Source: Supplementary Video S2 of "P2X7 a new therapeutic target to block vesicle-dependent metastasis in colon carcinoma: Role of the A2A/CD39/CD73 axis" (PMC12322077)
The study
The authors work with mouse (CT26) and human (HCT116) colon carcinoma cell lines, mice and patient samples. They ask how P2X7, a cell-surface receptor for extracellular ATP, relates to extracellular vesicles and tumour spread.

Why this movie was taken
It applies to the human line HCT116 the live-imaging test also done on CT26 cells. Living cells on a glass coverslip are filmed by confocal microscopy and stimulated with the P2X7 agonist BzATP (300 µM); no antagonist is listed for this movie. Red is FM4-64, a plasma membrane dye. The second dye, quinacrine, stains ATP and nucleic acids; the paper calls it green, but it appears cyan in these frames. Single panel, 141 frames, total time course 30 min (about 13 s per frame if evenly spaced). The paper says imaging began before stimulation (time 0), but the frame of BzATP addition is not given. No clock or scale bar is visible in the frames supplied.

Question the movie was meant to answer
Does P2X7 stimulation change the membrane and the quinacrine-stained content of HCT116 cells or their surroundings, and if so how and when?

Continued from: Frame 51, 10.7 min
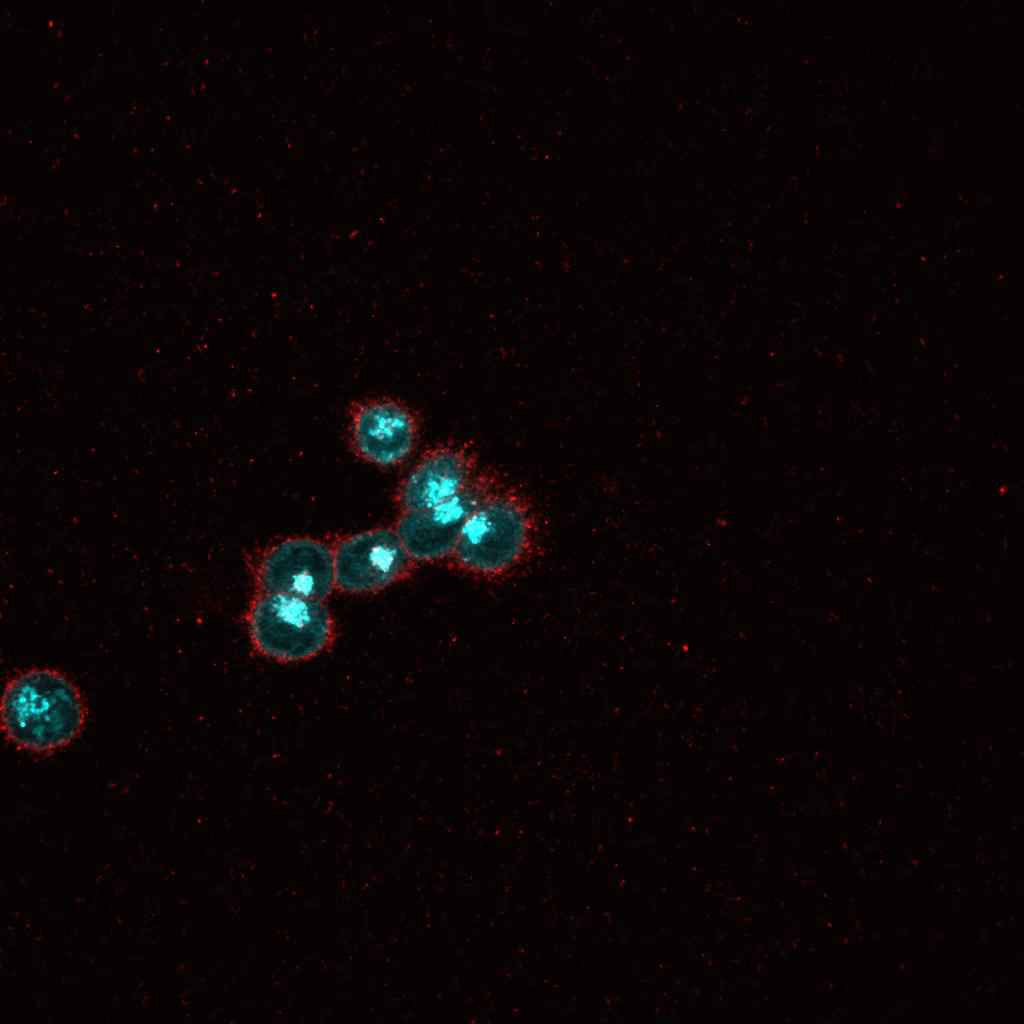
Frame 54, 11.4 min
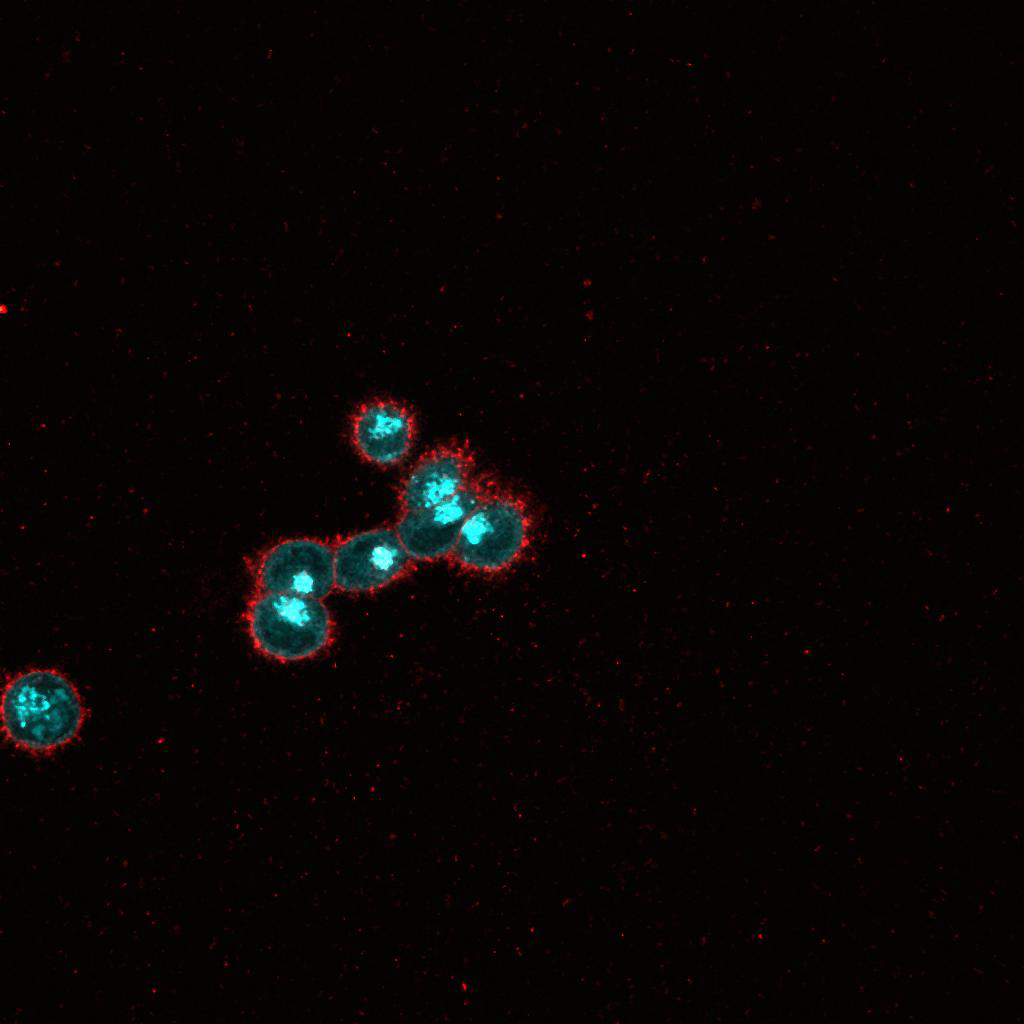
The cells begin to recover FM4-64 on their free surfaces within about 40 s, so the earlier loss was not a lasting loss of dyed membrane. Their fine granular halo gives way to brighter, coarser beads and short spikes close to the surface, clearest on the small isolated cell, the upper chain and the lower pair. The contacts lag behind: the middle cell's line is faintest near 11.1 min and only starts to return by 11.4 min.

Meanwhile the particles in the medium become sparser, by roughly a third. FM4-64 is probably re-entering membranes as mixing ends and aggregates disperse or settle, reaching exposed membrane before sheltered membrane, and some aggregates may stick to the cells. The surface beads could instead be small blebs or vesicles forming after P2X7 opening, or dye gathering on existing microvilli. No bead is seen growing and detaching, so shedding remains unproven.

Diffuse quinacrine now starts to rise, by about 10-25% in the distant isolated cell, the lower pair and the middle cell, while the upper and rightmost chain cells do not yet follow. Cells that re-accumulate dye this way are not grossly ruptured, and the compact, bright stores argue against bulk granule release so far.

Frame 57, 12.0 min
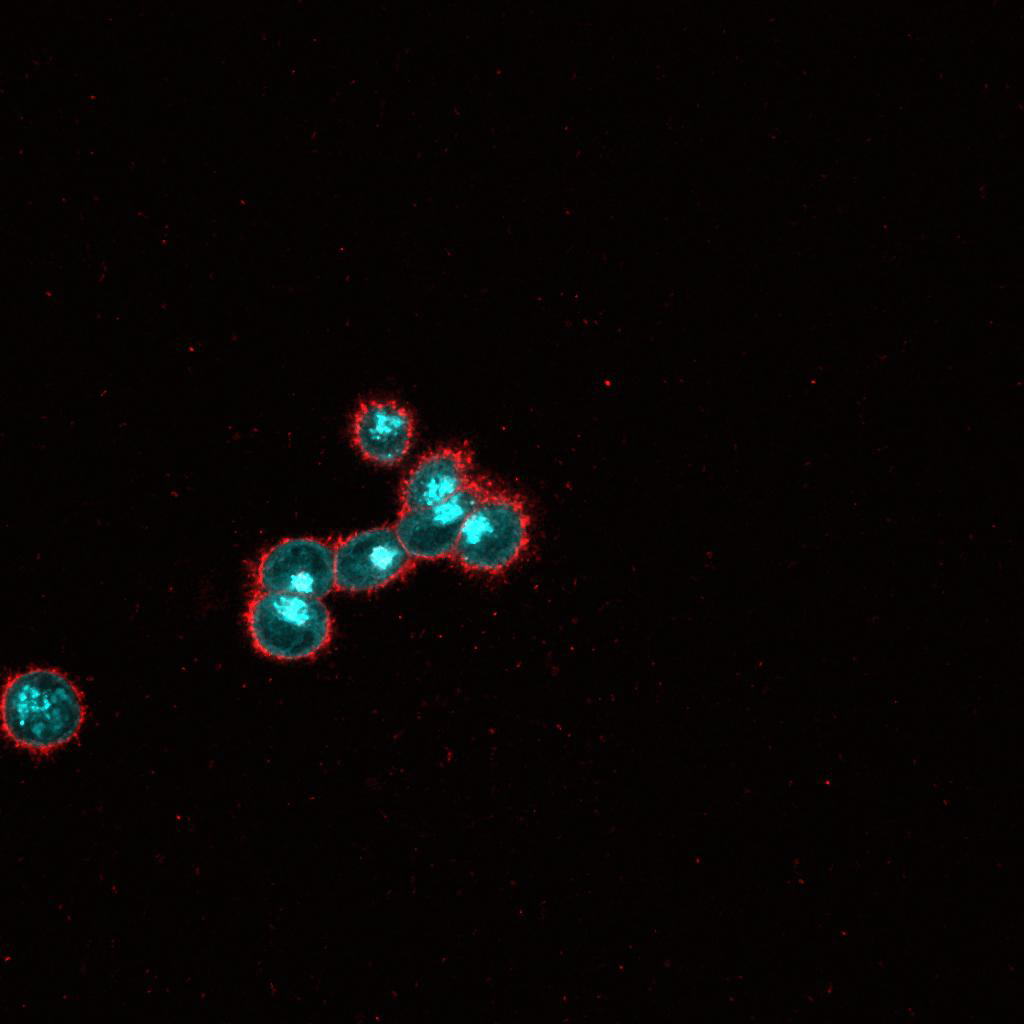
The cells keep regaining FM4-64 at their surfaces as the medium clears. The separate beads and spikes of 11.4 min fill into a thicker, brighter, nearly continuous fringe by 12.0 min, clearest around the lower pair, the upper chain and the small isolated cell. Contact lines strengthen too, so some dye is back in the plasma membrane itself.

Free surfaces still look more heavily labelled than the sheltered contacts. That fits settling aggregates sticking to exposed membrane, dye filling dense microvilli, or small vesicles forming there and staying attached after P2X7 opening. Particles in the medium halve while the fringe grows, which favours dye or particles returning to cells over net release of shed vesicles, though drift out of the focal plane would also thin them.

The cells take up quinacrine at the same time: the diffuse pool rises by about 10-30% along the chain in some 40 s, though not in the small isolated cell. Both dyes returning together suggests one shared cause, such as the medium re-equilibrating after mixing. No bead is seen detaching, no large bleb forms and quinacrine stores stay compact, so neither bulk granule release nor membrane rupture is evident less than two minutes after the particles filled the medium.

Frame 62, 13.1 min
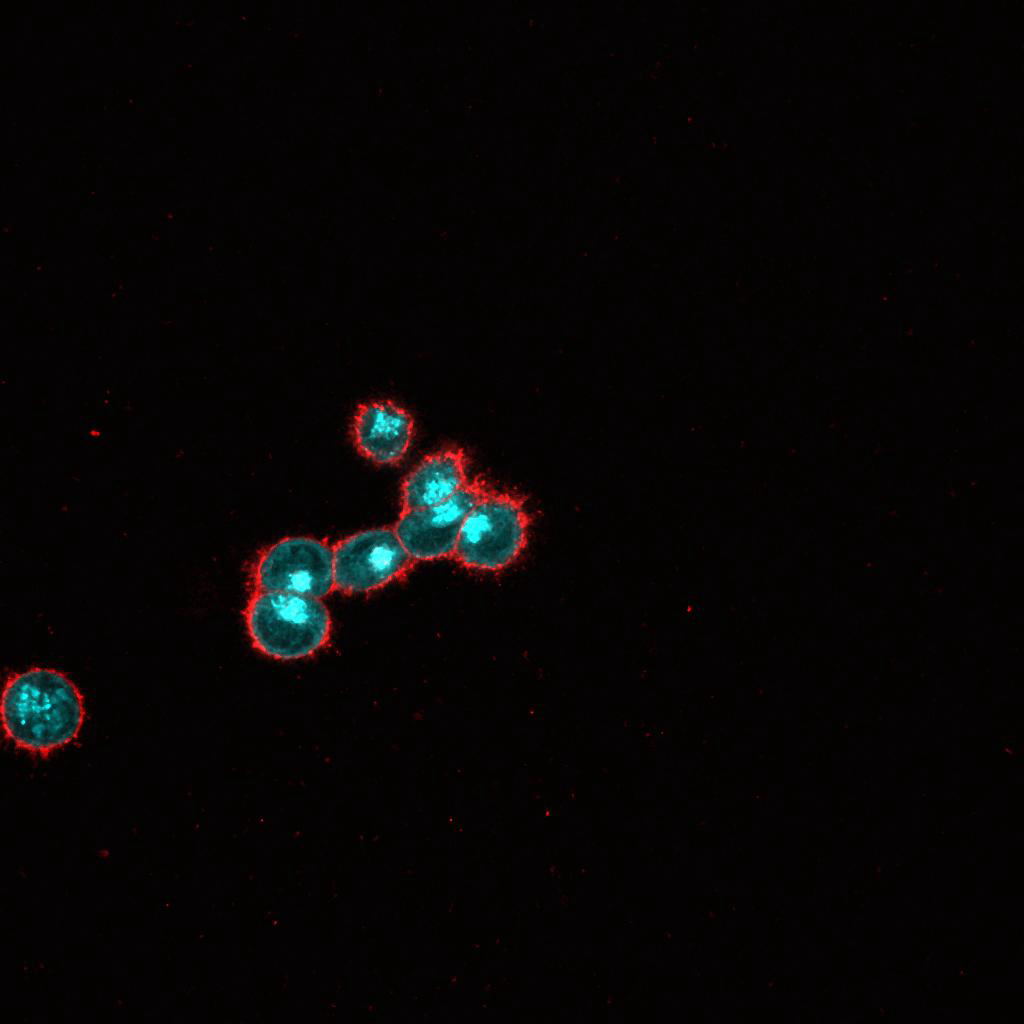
The cells complete a joint recovery of both dyes. The granular FM4-64 fringe gradually tightens into a brighter, more continuous rim with short attached spikes, clearest on the distant isolated cell and the lower pair, while the loose outer beads thin out. The lines at cell contacts also become clearer, so dye is reaching sheltered membrane too, probably by diffusing between the cells or laterally within the outer leaflet.

This favours dye re-entering intact membrane and its microvilli over aggregates merely stuck outside, although a small focus change could sharpen the rims. The medium keeps clearing, so net accumulation of shed vesicles is not evident; small vesicles drifting out of the focal plane would be missed.

Diffuse quinacrine rises slightly further and in most cells returns to about its level before the drop at 3.2 min, so that loss was reversible and the plasma membranes can still hold the dye. The granule clusters hold steady and no large blebs form. A lasting P2X7 response is still unproven.

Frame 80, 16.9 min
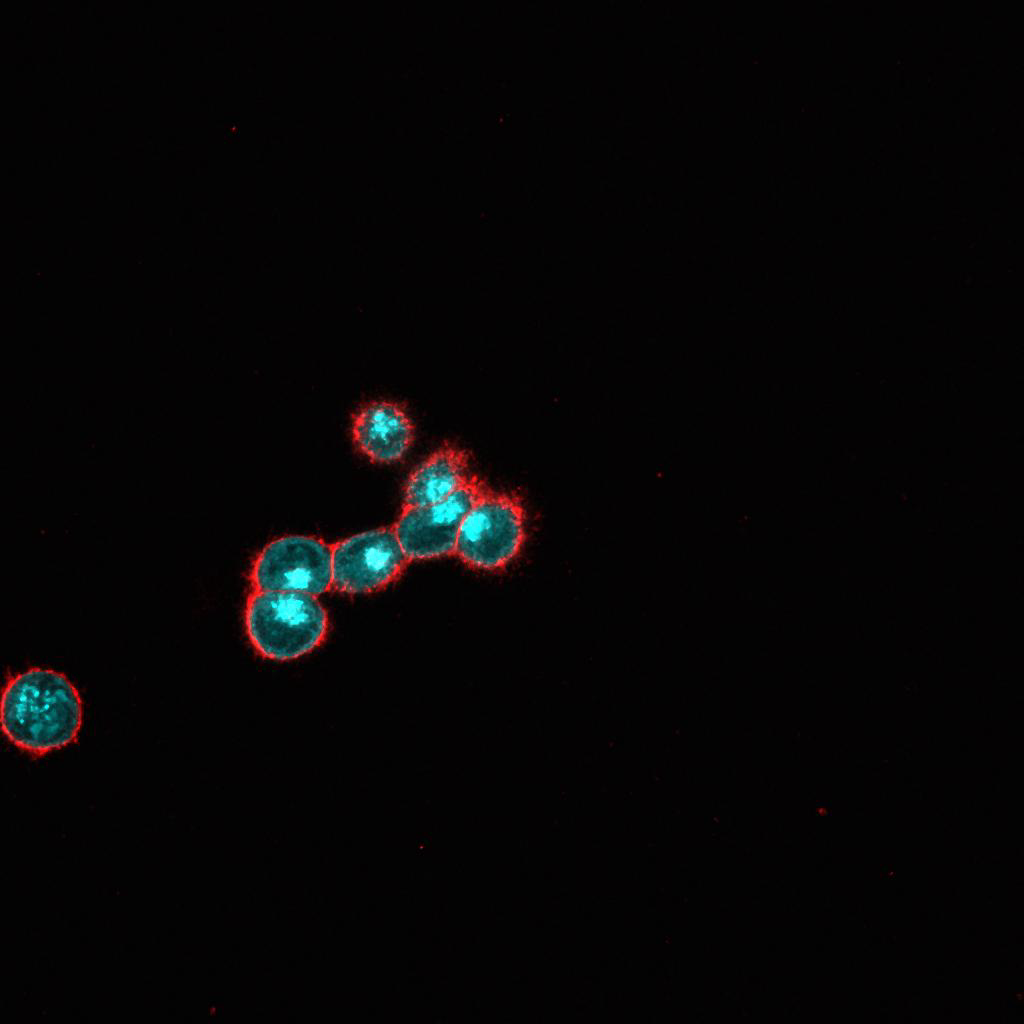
The cells settle into a new steady state, with FM4-64 back in their plasma membranes and the medium almost cleared of particles. The rims of the lower pair and the distant isolated cell fill into smoother, more continuous bands, and the contact lines along the chain become stronger. This supports dye returning to intact membrane, including sheltered membrane, and the clearing gives no sign of sustained vesicle release into this focal plane.

The upper chain and the small isolated cell differ: their attached spikes give way by about 14.4-15 min to a looser, beaded fringe that then persists. Over the same minutes the optical sections of the upper chain cell, the small isolated cell and the rightmost chain cell narrow by about 10-20%, while the distant cell and lower pair keep their size. Small blebs or vesicles held at the surface after P2X7 opening could produce the beads and ion loss could shrink the cells, but a focal plane nearer the caps of these cells, cutting microvilli crosswise, explains both more simply. No bead is seen detaching.

Quinacrine-stained granules rearrange locally but remain inside, and the diffuse pool holds. Almost seven minutes after the particles filled the medium, neither bulk granule release nor membrane rupture is evident.

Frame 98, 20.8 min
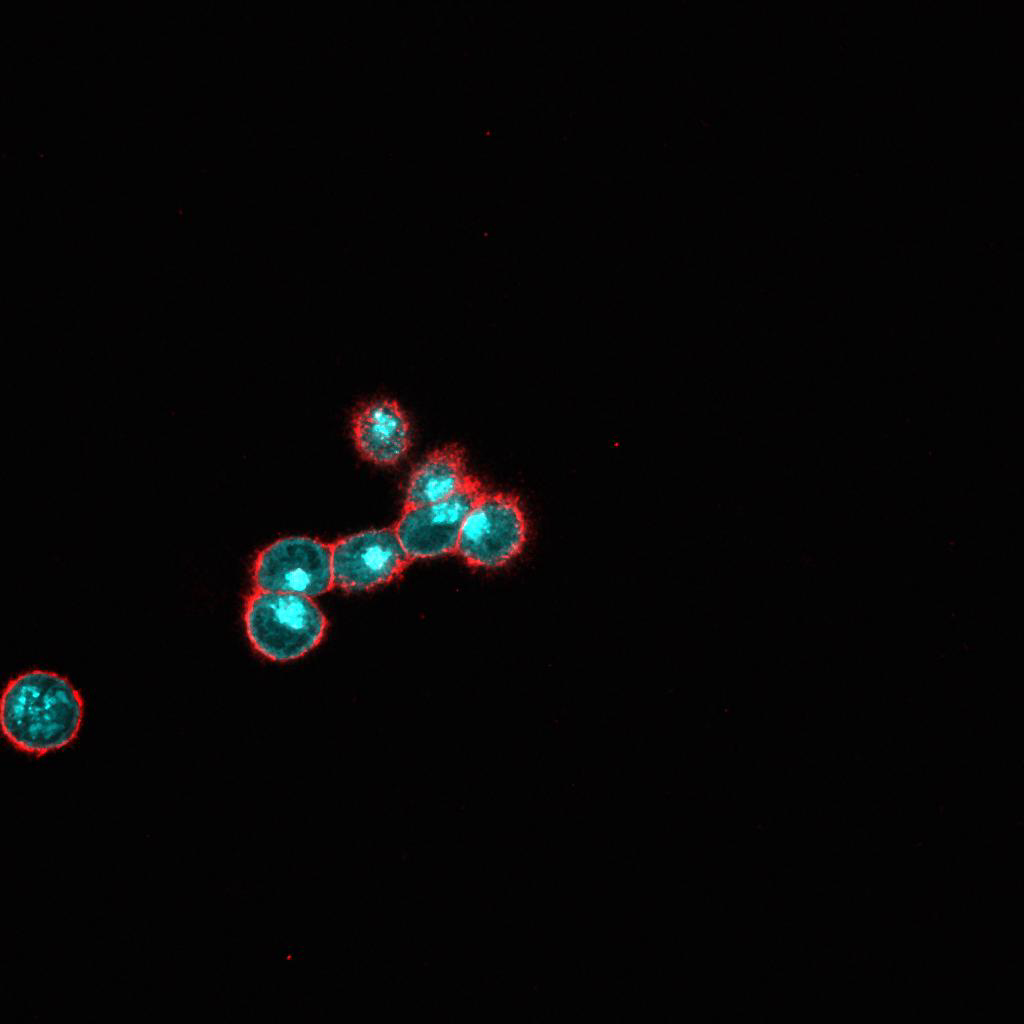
The cells largely hold their steady state, and the clearest change is in the small isolated cell. From about 18.2 min its FM4-64 rim breaks into dots, some lying over the cell body, while small quinacrine-stained granules appear scattered outside its main cluster; both persist to 20.8 min. Granules may be dispersing along microtubules while dyed membrane is internalised. However, a focal plane closer to the cap of this small, round cell would also show microvilli end-on and reveal peripheral granules, and its optical section has narrowed, as expected near a cap. The middle chain cell's free edge turns slightly more granular too, whereas the distant isolated cell keeps a smooth rim, so any P2X7 response would have to be uneven.

The beaded fringe around the upper chain neither expands nor visibly detaches, and only occasional specks cross the medium, which argues against strong ongoing shedding in this plane. Diffuse quinacrine creeps up by roughly 5-15% in most chain cells and the distant cell, so dye is still entering or redistributing rather than being lost. Contacts hold, no large blebs form, and the main quinacrine stores remain inside. More than ten minutes after the particles filled the medium, the cells show no sign of bulk granule release or lysis.

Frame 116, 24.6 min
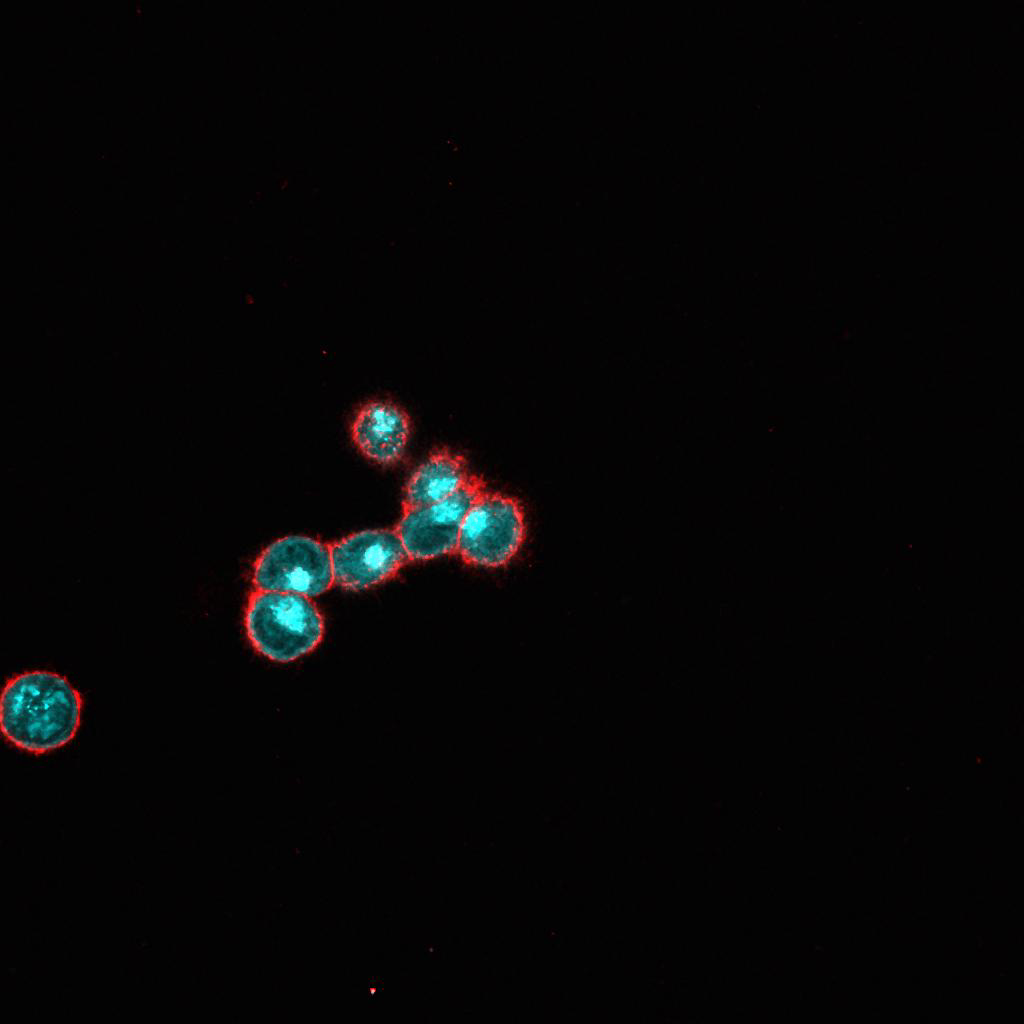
The cells hold their steady state for almost four more minutes. Contacts persist, no cell swells or forms a large bleb, and the quinacrine stores and diffuse pool stay inside, so about 14 min after the particles filled the medium neither lysis nor bulk granule release is evident.

In the small isolated cell, FM4-64 dots remain over the body, now clearest in the half away from its main granule cluster, while its outer fringe looks slightly tighter. Dyed membrane may be accumulating in endosomes, but microvilli on the cell's cap, seen end-on, would give the same dots. The distant isolated cell also shows a few faint dots in the FM4-64 channel at 24.6 min. They sit on its brightest quinacrine-stained granules, and equally faint ones were already there long before, so bleed-through is likelier than endocytosis and its rim stays smooth.

The beaded fringe around the upper chain flickers without growing or visibly detaching. Specks in the medium are few and appear only briefly, with no traceable origin, so continued vesicle shedding is still unproven.

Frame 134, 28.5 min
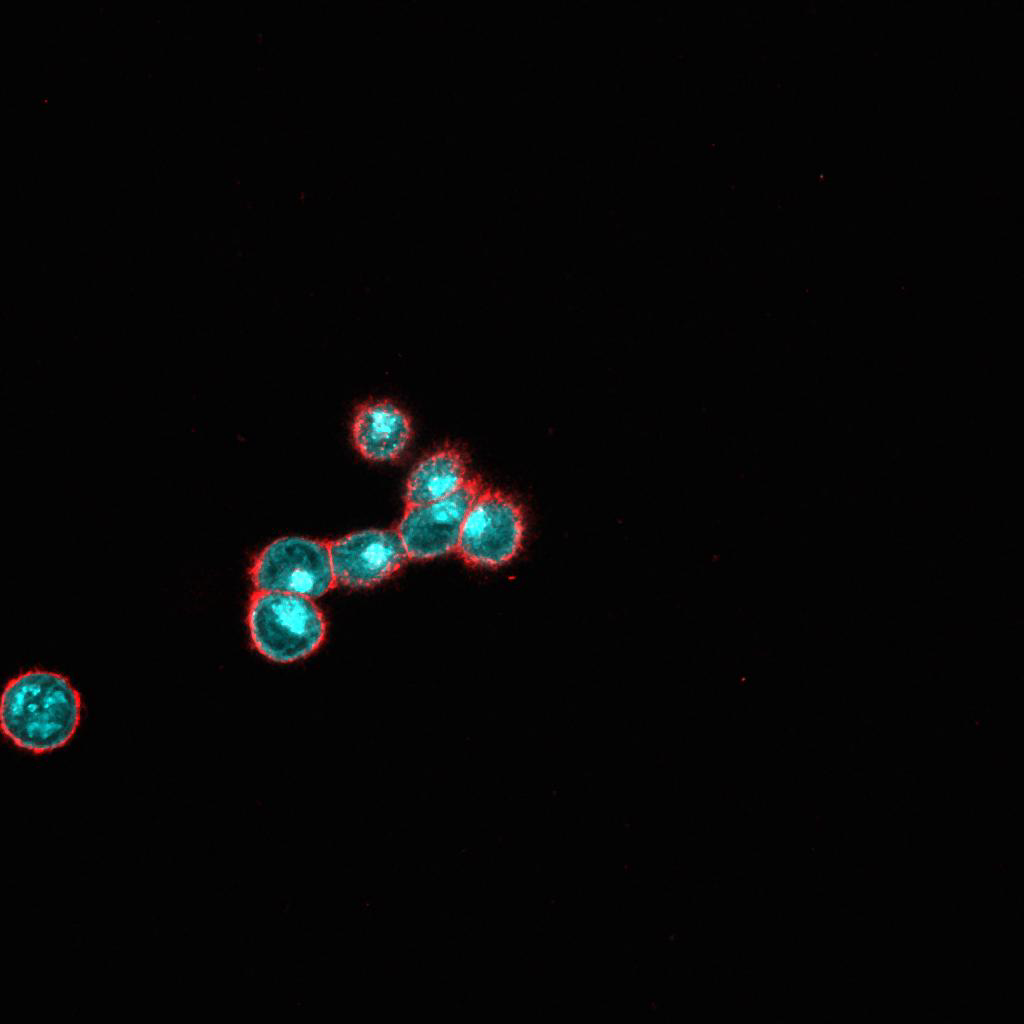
The cells take on more diffuse quinacrine while otherwise keeping their steady state: the pool rises by about 10-20% in every cell by 28.5 min, about 18 min after the particles filled the medium. Contacts stay intact, and no large blebs, swelling or dye loss appear, so lysis remains unsupported. In the cell just below the upper chain cell, the granule cluster dims and breaks into separate patches. Its stores may be dispersing or losing dye to the cytosol, but a focal plane moving off the cluster would look the same, and the other chain clusters stay bright.

The small isolated cell still carries FM4-64 dots over its body, though they look fewer, and the upper chain cell now shows similar dots beside its granule cluster. Dyed membrane may be entering endosomes, but microvilli seen end-on near the caps of these small cells remain equally plausible.

An FM4-64-positive rod about one-seventh of a cell diameter long lies just off the rightmost chain cell from about 27.0 min. It stays nearly in place but points a different way in almost every frame, so it is tumbling, probably on a tether or in still fluid, rather than stuck flat to the glass. It could be a membrane fragment, a bacterium or debris; no budding precedes it.

